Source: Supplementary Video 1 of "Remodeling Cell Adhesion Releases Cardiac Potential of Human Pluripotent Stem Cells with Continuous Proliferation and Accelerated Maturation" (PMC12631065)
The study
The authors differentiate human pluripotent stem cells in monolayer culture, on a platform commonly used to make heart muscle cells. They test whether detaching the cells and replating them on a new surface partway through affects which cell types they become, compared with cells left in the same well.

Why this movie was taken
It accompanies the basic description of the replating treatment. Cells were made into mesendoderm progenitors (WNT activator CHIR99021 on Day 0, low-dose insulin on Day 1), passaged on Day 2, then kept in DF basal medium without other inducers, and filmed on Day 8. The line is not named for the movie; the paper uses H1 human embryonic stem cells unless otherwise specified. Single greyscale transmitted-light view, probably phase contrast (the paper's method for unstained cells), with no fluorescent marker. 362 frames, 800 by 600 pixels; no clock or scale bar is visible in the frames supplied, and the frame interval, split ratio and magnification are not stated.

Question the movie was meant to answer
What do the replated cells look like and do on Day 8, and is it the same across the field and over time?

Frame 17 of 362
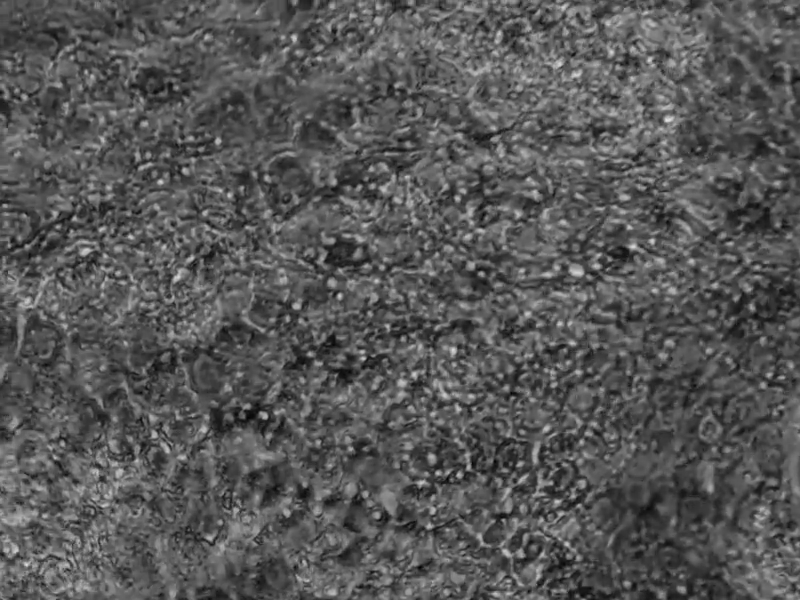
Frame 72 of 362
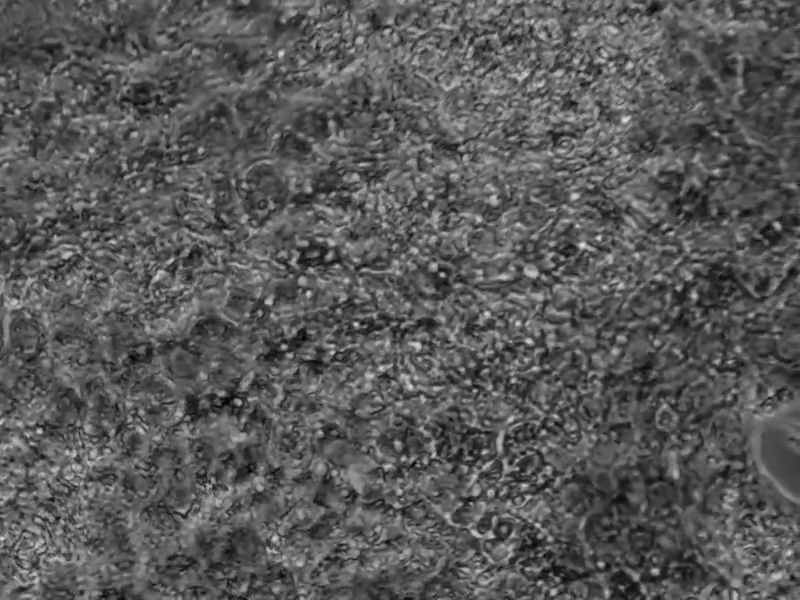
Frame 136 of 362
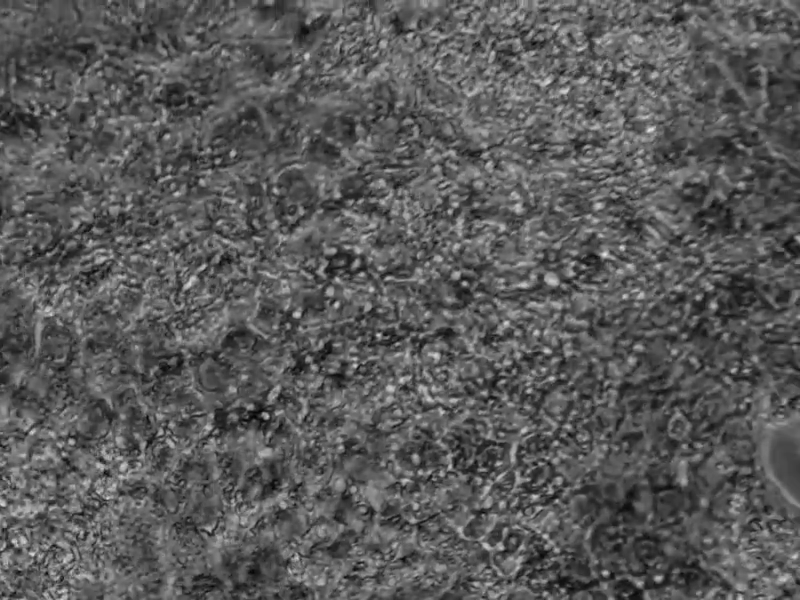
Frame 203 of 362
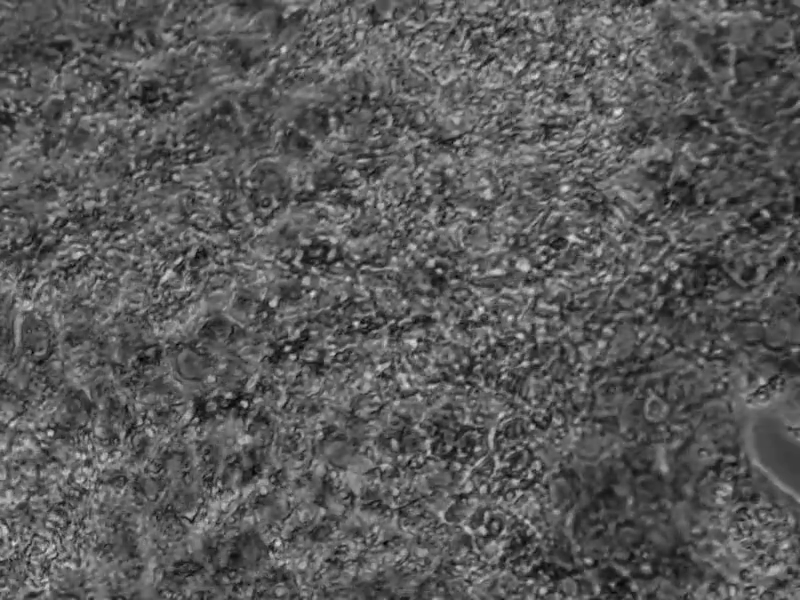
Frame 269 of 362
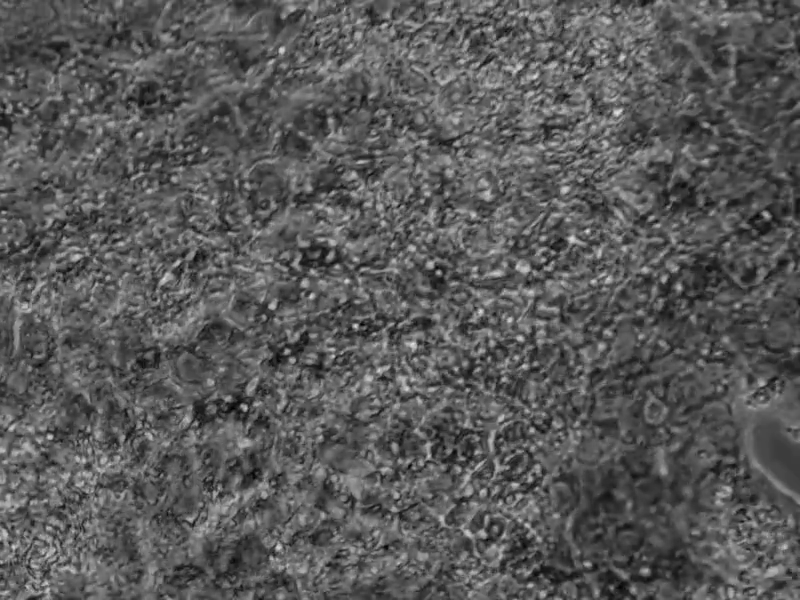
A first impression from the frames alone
The order of contraction switches within one beat while the period holds. Frames: the kymograph shows repeated arch-shaped cycles up to about frame 137. After that it shows U-shaped, tilted cycles that continue to the end, still about 16 frames apart. The notes' tracking has lower tissue leading before the switch and upper, vesicle-side tissue leading by one to two frames afterwards, with no jump in cell position. Knowledge: the site of activation sets the direction of motion in heart-cell sheets. Inference: a second pacemaker site with a nearly equal rate took over, or conduction changed route (block or opening of a path). The switch is abrupt and is kept for about 13 beats, with no alternation, which looks like a change between two stable activation patterns. The background does not mention it.

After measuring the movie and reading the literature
Heart-cell sheet abruptly changes its beat's starting side
Partway through the movie the beating sheet of human heart cells changes, over about one beat, from the lower left of the view shortening before the upper right (7 of 7 beats) to the upper right shortening first (13 of 13 beats), at nearly the same rate, as would happen if a different pacemaker spot took over, although no electrical recording tests that.

By Day 8 the replated cells form a sheet that shortens about every 16.4 frames. Does the order of shortening inside a beat really switch, or was the kymograph misled by a moving dish, a cut or a focus change?

What cannot be answered comes first. The movie holds no electrical signal, so a second pacemaker is untested. The one available timing test, a lasting reset of rhythm, did not support it: the beat after the transition fell on the old time grid, within a jitter of about one frame.

The switch itself is real. I measured local area strain, which sliding of the whole sheet cannot create. Upper-right tissue shortens before lower-left in 0 of 7 beats before the switch and 13 of 13 after, by four timing measures; relaxation order reverses as well, 7 of 7 against 12 of 12. Timing maps agree within each group (r at least 0.89) and not between them (r about 0), whichever of three reference frames is used. The loop traced by the sheet reverses sense. One beat, at frame 134, is intermediate. Frames follow one another without a break and sharpness is unchanged. The lags are small, about one frame, and before the switch there is no clean wave across the view. Two corrections to the first reader: rest position shifts by several pixels, and timing is more scattered afterwards. Shortening also deepens from about 10% to 15%, and the stretch before each contraction nearly vanishes.

My preferred cause, at about 0.62, is takeover by another pacemaker region of similar rate. An intermediate beat is what two meeting wavefronts would give, and lost pre-stretch suggests this field is now excited earlier relative to its neighbours. A changed conduction route is the main rival and fits the unbroken time grid. The only other movie does not repeat the abrupt switch: its pattern drifts over seven to eight beats and resets with a long interval, three times in 24 beats, which two coupled sources or gradual conduction delay could give. Contraction order is also an imperfect proxy for excitation in human iPSC sheets.

The source paper says only that the cells beat; neither the figures tied to the two videos nor the supplements opened show activation order. The nearest paper, on murine cultures, already describes abrupt changes of the leading site and explains them by takeover; rat monolayers do the same. What is left is one undescribed instance in a human stem-cell sheet. My search was limited to open papers. Calcium or voltage mapping, with pacing from each side, would separate takeover from rerouting.

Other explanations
1. Same pacemaker, changed conduction route (block or opening of a path), about 0.26. For: period nearly unchanged and beat 8 on the old time grid. Against: needs an abrupt, lasting change without drug or pacing; a graded intermediate beat is less expected. Untested, not excluded.
2. Mechanical change only (tissue outside the view tears loose or attachment gives way), about 0.09. For: rest position shifts by several px; strain amplitude and pre-stretch change. Against: both contraction and relaxation order reverse in every beat, with one graded beat between.
3. Reentry replacing a focus, about 0.02. Against: nearly identical period.
4. Splice, dish move or focus change, about 0.01. Against: continuous frame matching, similar sharpness, and rigid motion cannot change strain timing.

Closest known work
PMC9541716 (opened passages; J Physiol 2022) is nearest: murine ventricular cultures on electrode arrays, where the site of origin changes abruptly and unpredictably, seen as a large change in the slowness vector, explained as another region taking over when the first slows. Same kind of event. Differs: mouse, electrical recording, frequent switching.
PMC4452796 (opened passages; PLoS One 2015): neonatal rat monolayers, calcium maps; 1.3 sites per monolayer on glass, 2.8 on PDMS, the driving site changing within a 30 s record.
PMC7511828 (opened passages): hiPSC-CM sheets, field potential plus motion vectors; motion direction varies with paced site, but spontaneous contraction starts at several places.
PMC12900431 (abstract only): phase resetting in hiPSC-CM spheroids.
LEFT AS NEW: only the instance, one sustained reversal of contraction order through one intermediate beat in a human PSC-derived sheet, read without labels.

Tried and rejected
First tracking run gave no output. A +/-36 px search saturated after the switch and gave false strain spikes; replaced by +/-68 px. Tested and rejected as causes: splice, duplicate frames, focus change, choice of reference frame, choice of timing threshold. A fixed-dust test was uninformative (correlation -0.04). A reset-of-rhythm test did not support takeover and was indecisive. Flat strain at the lower-right edge after the switch was not used (beside the vesicle and frame edge).

